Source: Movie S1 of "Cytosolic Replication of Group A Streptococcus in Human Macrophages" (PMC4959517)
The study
The authors infect human macrophage-like cell lines and primary human macrophages with GAS and follow the fate of the bacteria inside the cells, using colony counts, fluorescence microscopy, flow cytometry and live imaging.

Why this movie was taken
It follows infection in individual living cells. U937 cells (human monocytic line, made macrophage-like with PMA) were infected with GAS strain M1T1 5448 expressing GFP (green = bacteria) at a multiplicity of infection of 0.5. The grey image appears to be transmitted light, showing the cells; the host cells carry no stated fluorescent marker. Gentamicin is in the medium to kill extracellular bacteria. The text says infected cells containing only 1 to 5 bacteria were selected. Single panel, confocal, 63x objective, one image every 20 min. The printed clock (h:min, apparently hours after bacterial uptake) runs from 02:00 to 11:40, although the caption says imaging ended at 10 h. The scale bar has no printed length; it is 5 µm in the related figure stills, but not stated for the movie.

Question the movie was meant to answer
What happens over time to the number and arrangement of bacteria in living U937 macrophages, and when do any changes occur?

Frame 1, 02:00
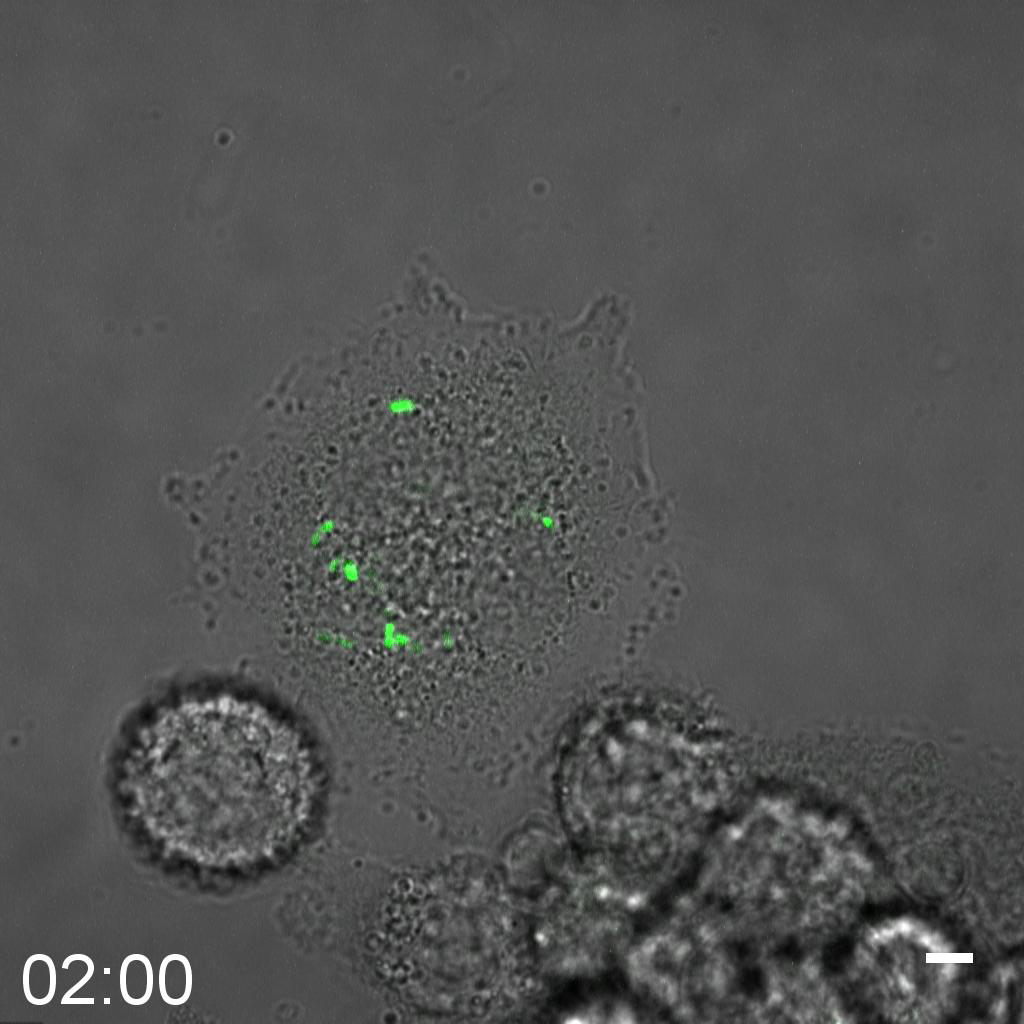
The system is a macrophage holding bacteria it has engulfed. A PMA-differentiated U937 cell normally seals prey into a phagosome, which acidifies, fuses with lysosomes and fills with hydrolases and other antimicrobial factors. GAS, a coccus that grows in chains, is known from other work to resist this through M1 protein and the pore-forming toxin streptolysin O, which can damage the vacuole membrane. Gentamicin enters host cells poorly, so bacteria outside are killed while those inside meet mainly the cell's own defences. The experiment asks whether these few survivors are destroyed, persist or multiply.

At two hours the central macrophage is well spread, with a thin, ruffled margin around a thick, vesicle-rich centre, so it looks intact and adherent. It carries GFP-positive GAS at about five separate sites within the granular cytoplasm, as dots, pairs and short chain-like groups. That scatter suggests several phagosomes rather than one shared compartment, though no membrane marker shows this. Some bacteria are dim, either because they lie off the focal plane or because their GFP is fading in acid or being degraded. The rounder neighbours show no clear GFP, as expected at low multiplicity. Viability and replication cannot be judged from this single time point.

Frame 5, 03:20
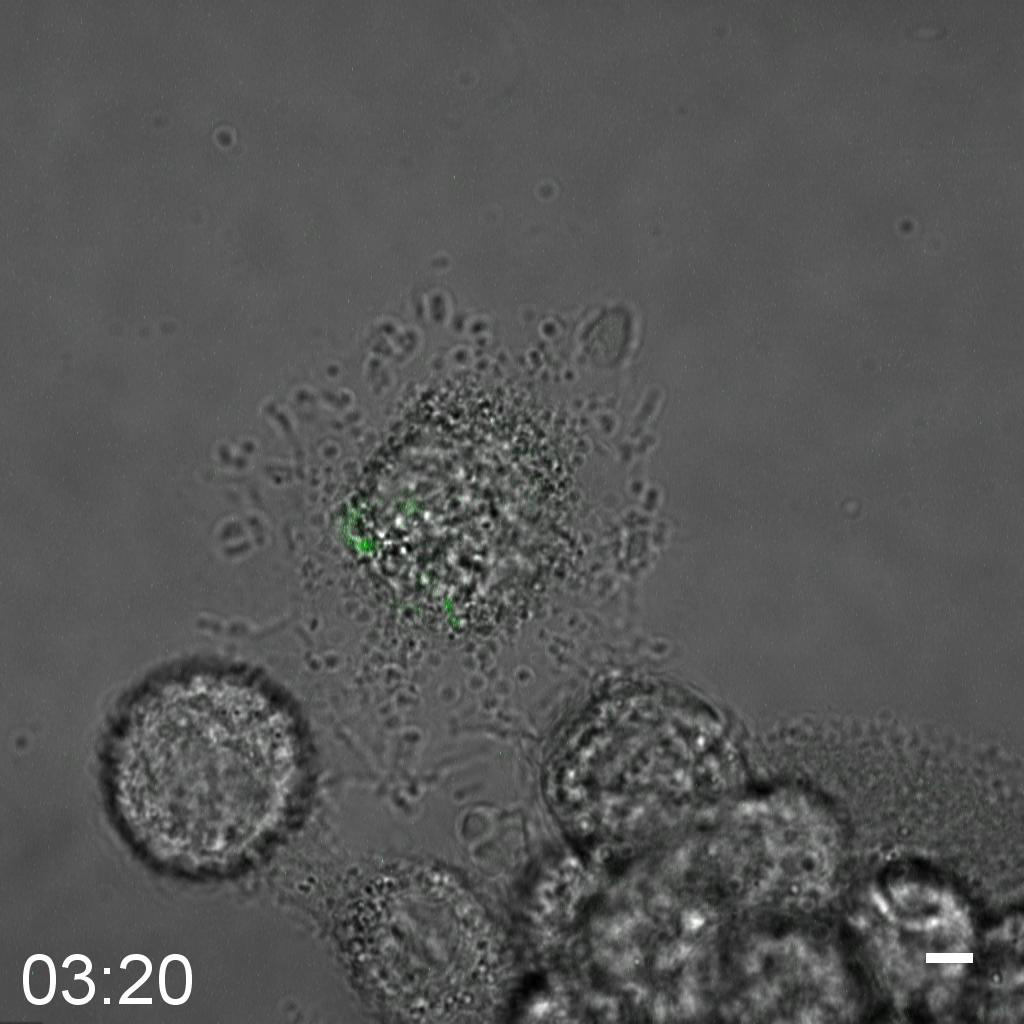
The infected macrophage is losing its spread shape. Its thin margin withdraws steadily over these 80 minutes, and the granular body contracts to a compact mass ringed by beads, short tubes and small vesicles. These are probably retraction remnants or blebs left as actomyosin tension pulls the cell in and adhesions release. Toxin damage, early death or light stress could each cause this. The neighbours are a weak control, since several were already round. The centre stays dense with shifting vesicles, so the cell has not obviously lysed.

The GAS are carried along: their sites change position from frame to frame, and by 03:20 most GFP lies at one edge of the body, with weaker patches elsewhere. The signal is no larger and looks dimmer, so these frames give no sign of net growth, although GAS in rich broth could double about twice in this time. Killing or acid-quenched GFP would fit, but one group dimmed and then brightened earlier, so movement through the focal plane explains part of it.

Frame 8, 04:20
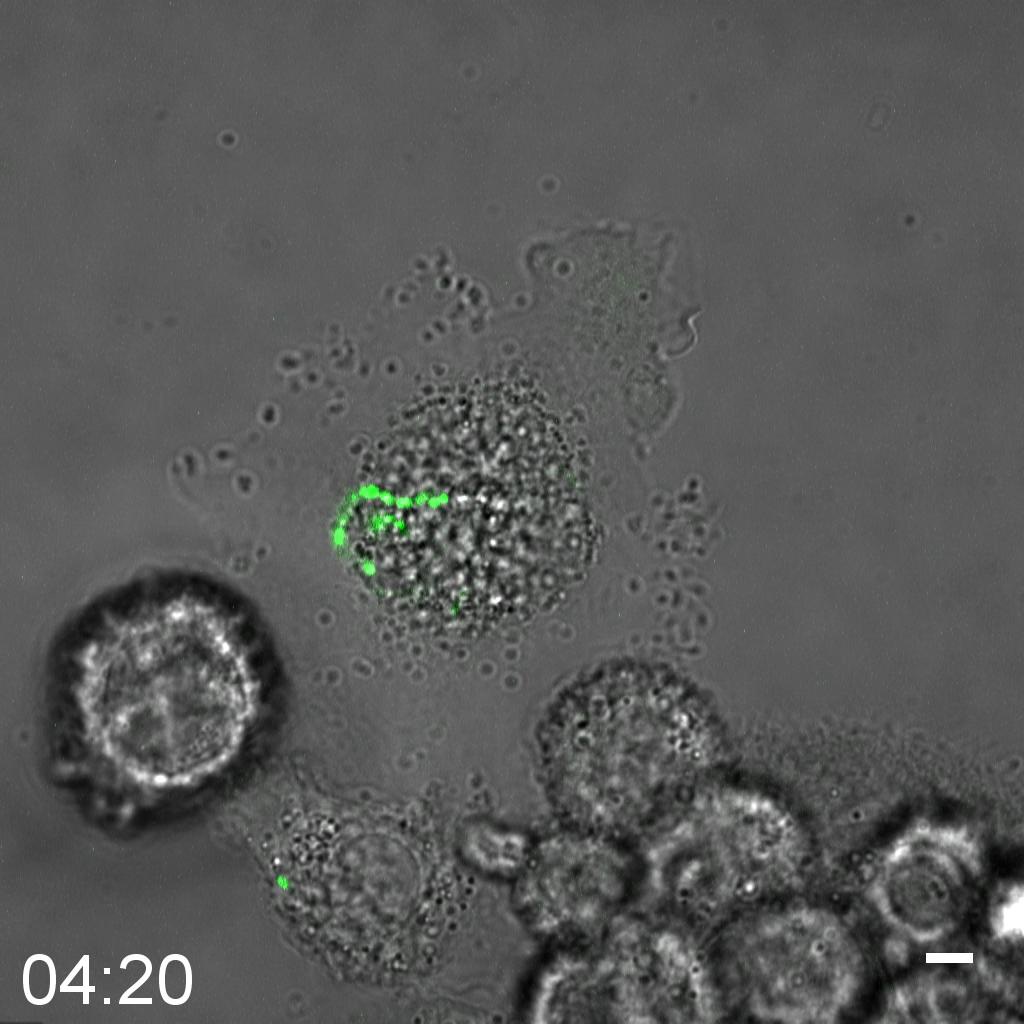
The GAS at one edge of the macrophage now appear to be multiplying. Between 03:20 and 03:40 the faint patch there resolves into a small curved arc, which is a tighter curl with an arm by 04:00 and, by 04:20, a long beaded chain reaching into the cell body. Streptococci divide in parallel planes and stay attached, so growth lengthens a chain. The brightening seems too large for an hour of division alone, so refocusing or recovering GFP probably contributes, and the earlier dimming was not wholesale killing. Weaker groups elsewhere do not grow visibly, suggesting that fate differs between sites. The early curl could reflect confinement in a vacuole, but without a membrane marker, vacuolar and cytosolic growth cannot be separated.

The macrophage is alive: its thin margin is visible again by 03:40 and a broad lamella extends on one side, so the earlier retraction was reversible, not the start of death. A spread neighbour carries a small GFP spot that fades and returns without growing.

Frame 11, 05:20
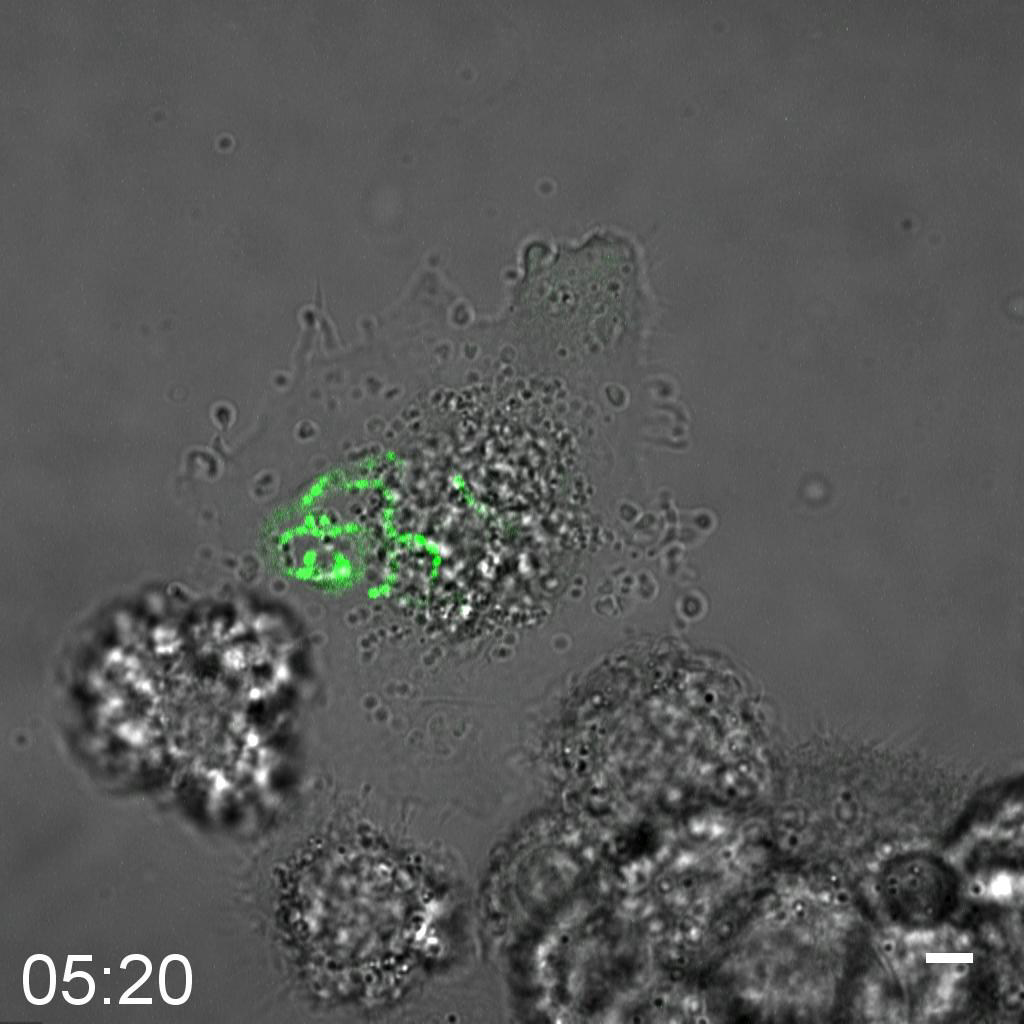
The GAS are now clearly multiplying inside a living macrophage. The single beaded chain and curl of 04:20 have become several long, looping chains by 05:20, with roughly twice as many cocci in focus or more. Fluctuations in focus remain, since the signal broke into separate clusters at 04:40, but the steady gain through 05:00 and 05:20 is hard to explain without division.

The growing chains occupy a bulge that first projects from the macrophage body at 04:40 and then widens. Folding at its tip suggests confinement by membrane, while straighter chains reach into the granular cytoplasm, and one lies apart, deeper in the cell. Growth despite gentamicin suggests that the bulge is still enclosed by host membrane, though vacuole or cytosol cannot be distinguished.

The macrophage keeps a ruffled lamella, so it tolerates this load for now. The lower neighbour contracts and its GFP spot is not seen after 04:20, through killing, quenching or defocus. The GFP-negative round neighbour turns lobed by 05:20. This could be blebbing under stress or the surface blebbing that accompanies cell division, which cannot be separated without a DNA marker.

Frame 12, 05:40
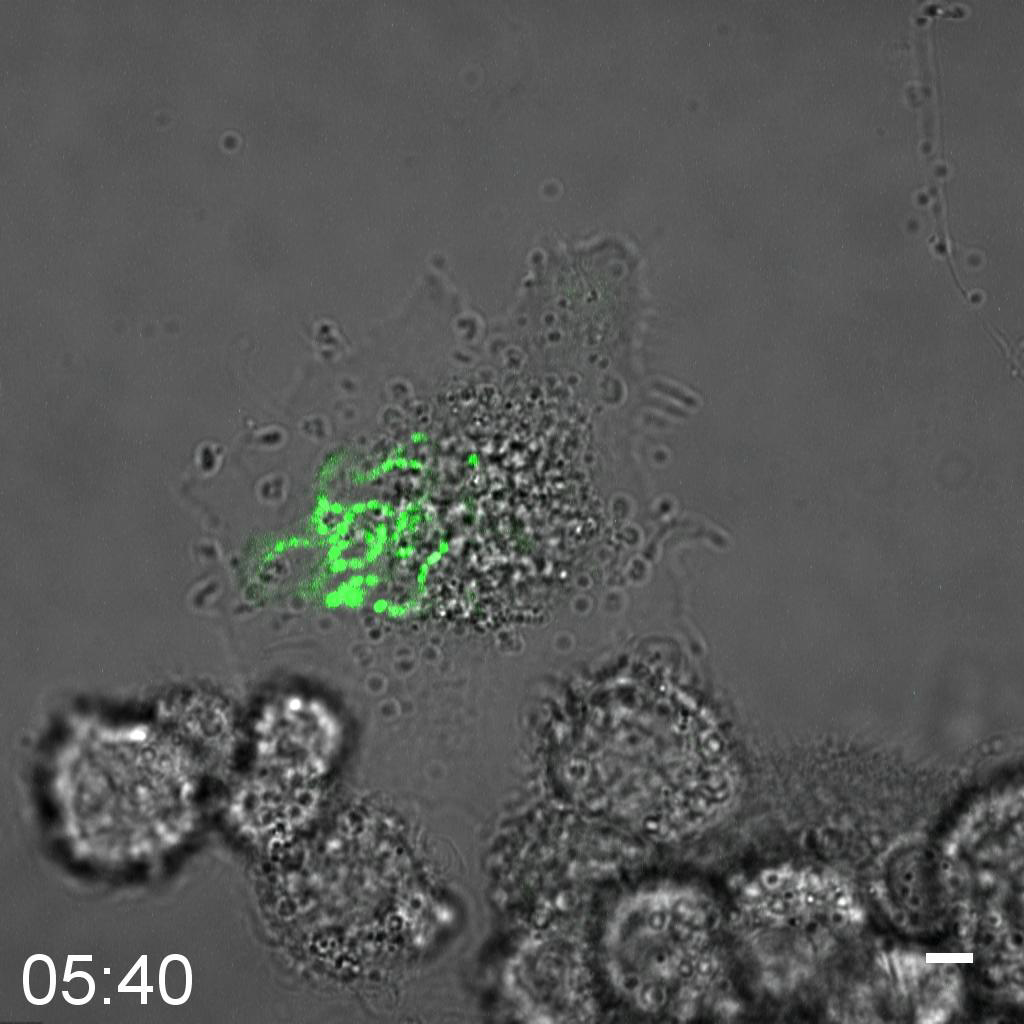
The GAS chains continue to gain cocci, but the larger change in these 20 minutes is in their arrangement. The loops of 05:20 have become a tangle of short arcs, rings and chains nearer the granular cytoplasm, with a dense cluster at the lower edge of the body. The rounded bulge is now a narrower, pointed projection holding a single chain. Chains that shift and fold this quickly are probably pushed by both their own growth and host cytoplasmic movement. The deeper chain shows only one spot, more likely tilted out of focus than destroyed. Haze around the chains could be defocused cocci or released GFP, so the gain is hard to count.

The macrophage keeps its granular body and a thin lamella, with no sign of lysis.

The lobed neighbour now appears as two rounded bodies meeting at a narrow junction. It may have been dividing, as a minority of PMA-treated cells can, although two overlapping cells separating would look similar.

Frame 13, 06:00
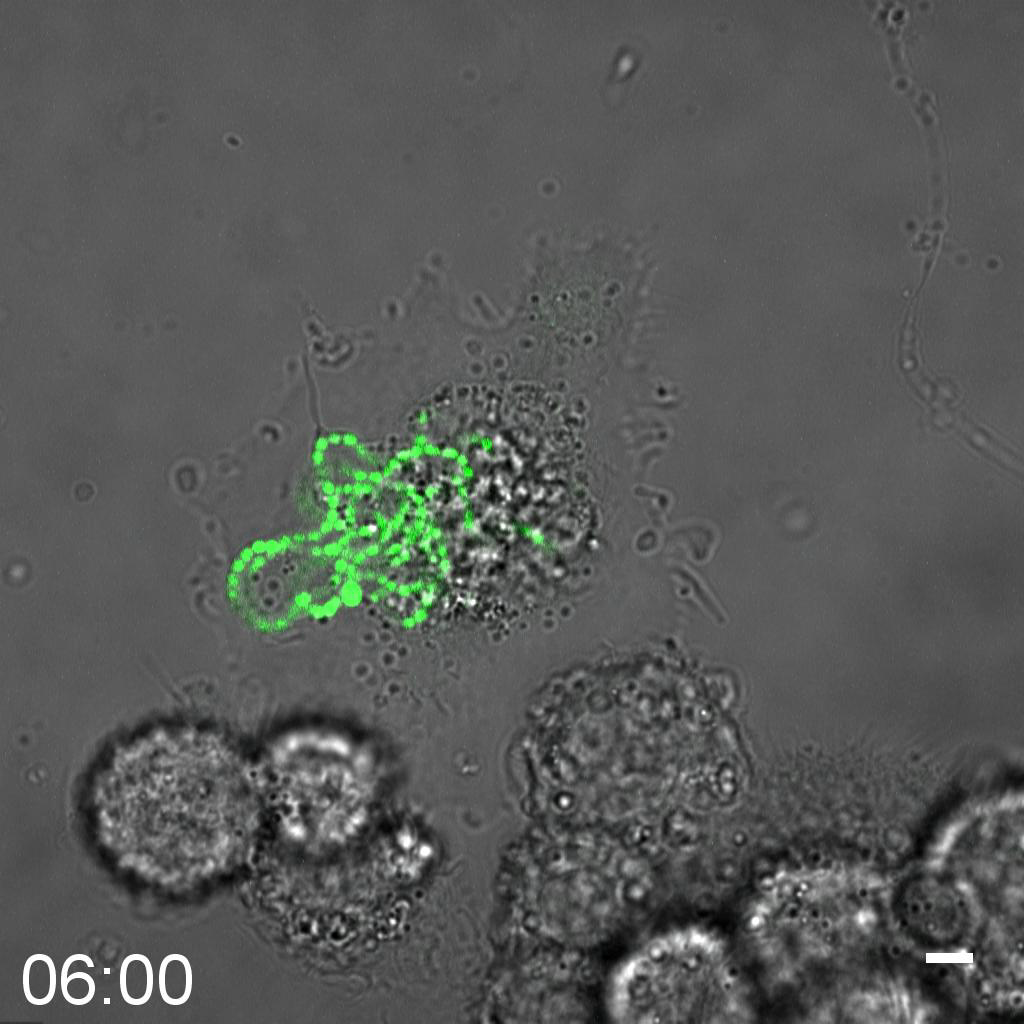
The GAS keep growing as chains and now press against the edges of the space that holds them. The pointed projection of 05:40 has swollen into a rounded bulge, and a beaded chain curves around its inner margin. A lengthening chain that meets a flexible boundary would bend along it, and may help push it outward. Small vesicles lie inside this loop, and other chains arc through the granular cytoplasm, so a single tight phagosome looks less likely. Cytosolic growth would fit, as would a large or leaky vacuole, or chains draped over the cell surface. More cocci are countable, partly because more chains lie in focus; a small group deep in the body shows that not all GAS are in the main tangle.

The macrophage's granular body is slightly more compact and its lamella fainter, with short remnants along the opposite margin, suggesting renewed retraction without visible lysis.

The paired neighbours are now smooth, round and unequal in size, roughly nine-tenths and two-thirds of the diameter of the single round cell seen earlier. Two touching cells would explain the inequality, but the pair's summed volume is close to that of the earlier cell, so an unequal division also remains possible.

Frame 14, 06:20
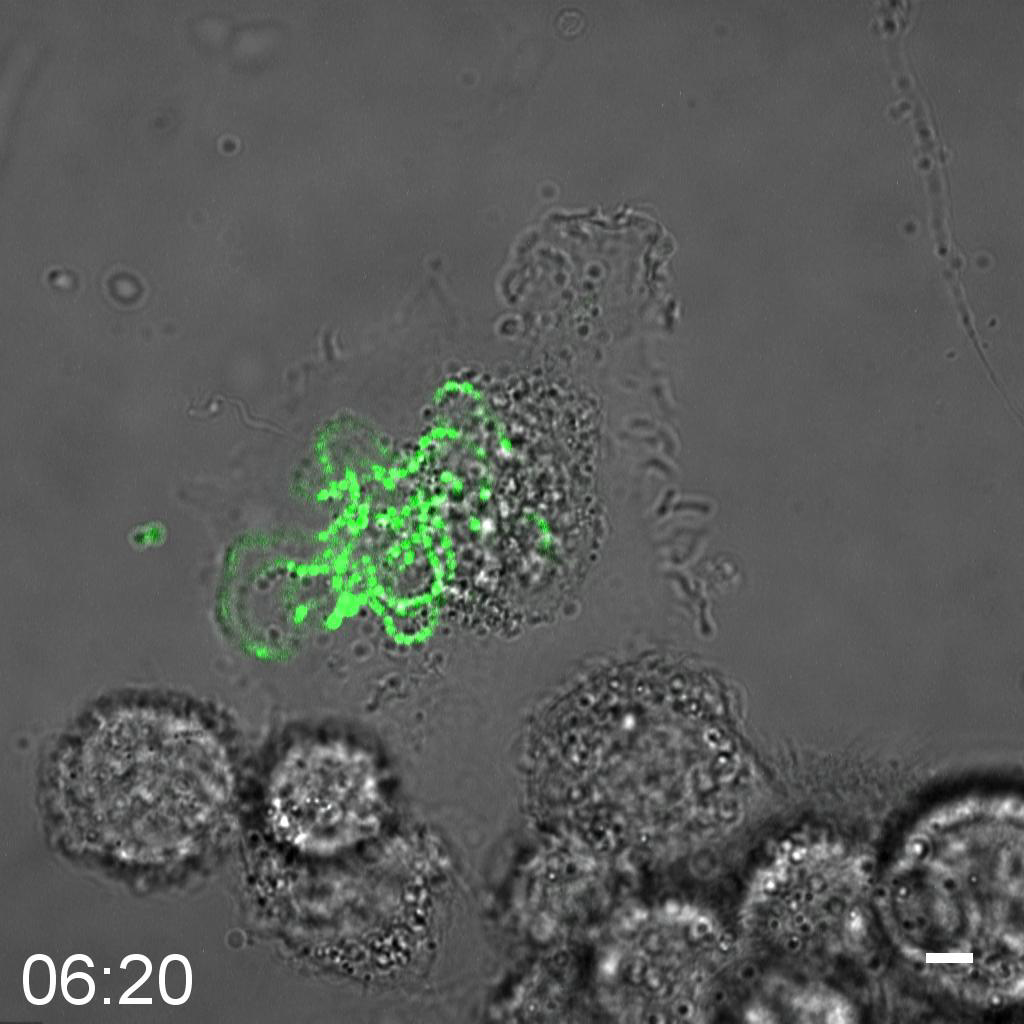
The GAS are spreading through more of the macrophage rather than only crowding its edge. A beaded chain now loops to the upper border of the granular body, another bows out at its lower border, and the small deep group of 06:00 has become a short curved chain. Growth along the chains, with cytoplasmic movement, would produce this, though a focal shift also brings different cocci into view. The wide bulge is slightly larger, but its peripheral chain is dim and hazy, more likely out of focus than killed.

A small GFP-positive body now lies clear of the macrophage. It could be cocci released from this cell or drifting in from elsewhere; no exit is seen, and GFP alone cannot show whether they survive gentamicin.

The macrophage displays a sharply ruffled lamellar lobe and an intact granular body, which weakens my suggestion of renewed retraction. The two round neighbours now stand slightly apart, which completed division or two originally separate cells would both produce.

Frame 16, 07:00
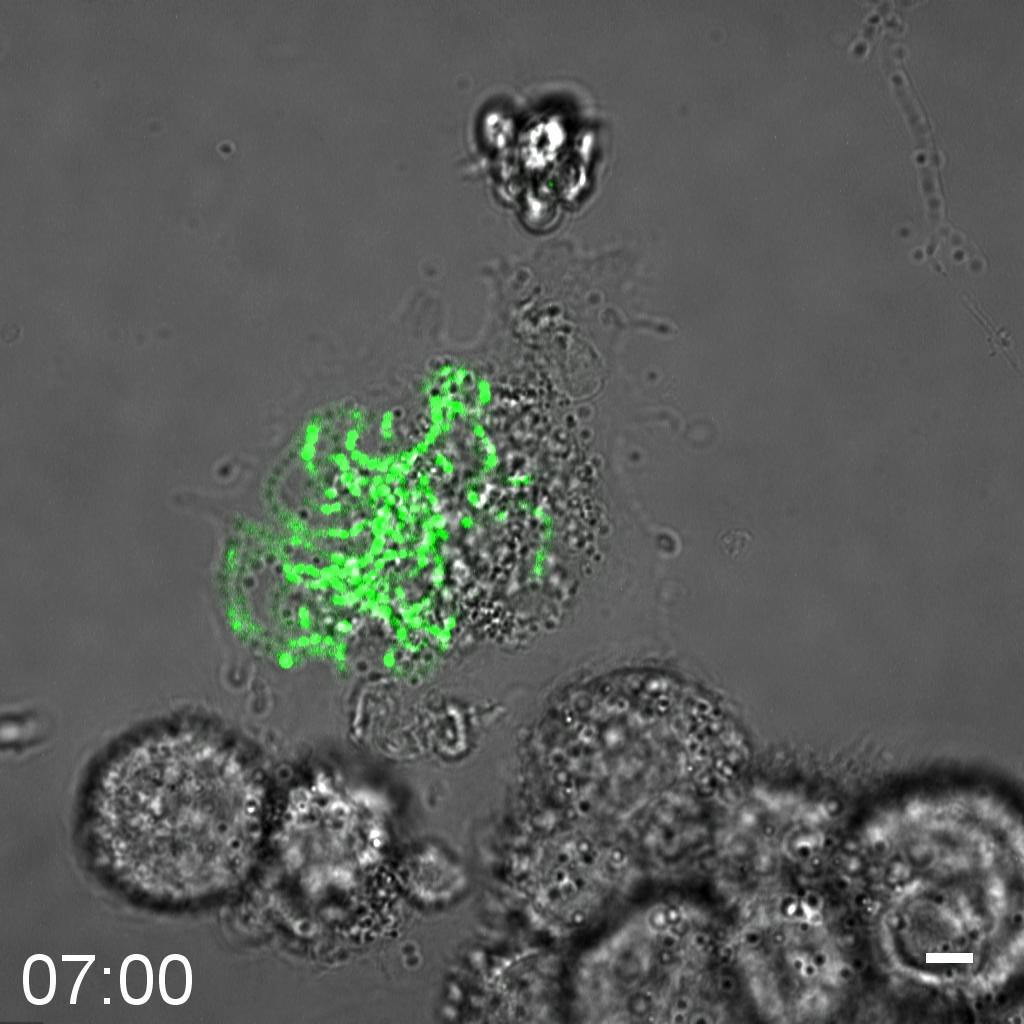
The GAS keep multiplying, and their chains now fill much of one side of the macrophage. The open loops of 06:20 become a tighter mesh by 06:40 and a dense mass of overlapping segments by 07:00, with more cocci along the upper border too. Many chains look shorter at 07:00; they may have broken, or may simply tilt through the focal plane. Chains still curve along the margins of rounded bulges, which fits growth within a flexible boundary. The deep chain lengthens by 06:40, then dims without clear further gain.

The macrophage still moves its edge: the upper lamellar lobe spreads at 06:40 and largely withdraws by 07:00, while a ruffled patch sharpens at the opposite margin. Its granular body persists, so this burden has not visibly lysed it.

The free GFP body is gone by 06:40, making a drifting particle more likely than local release. A refractile, blebbed body appearing nearby at 07:00 is probably a dead cell or fragment that drifted in.

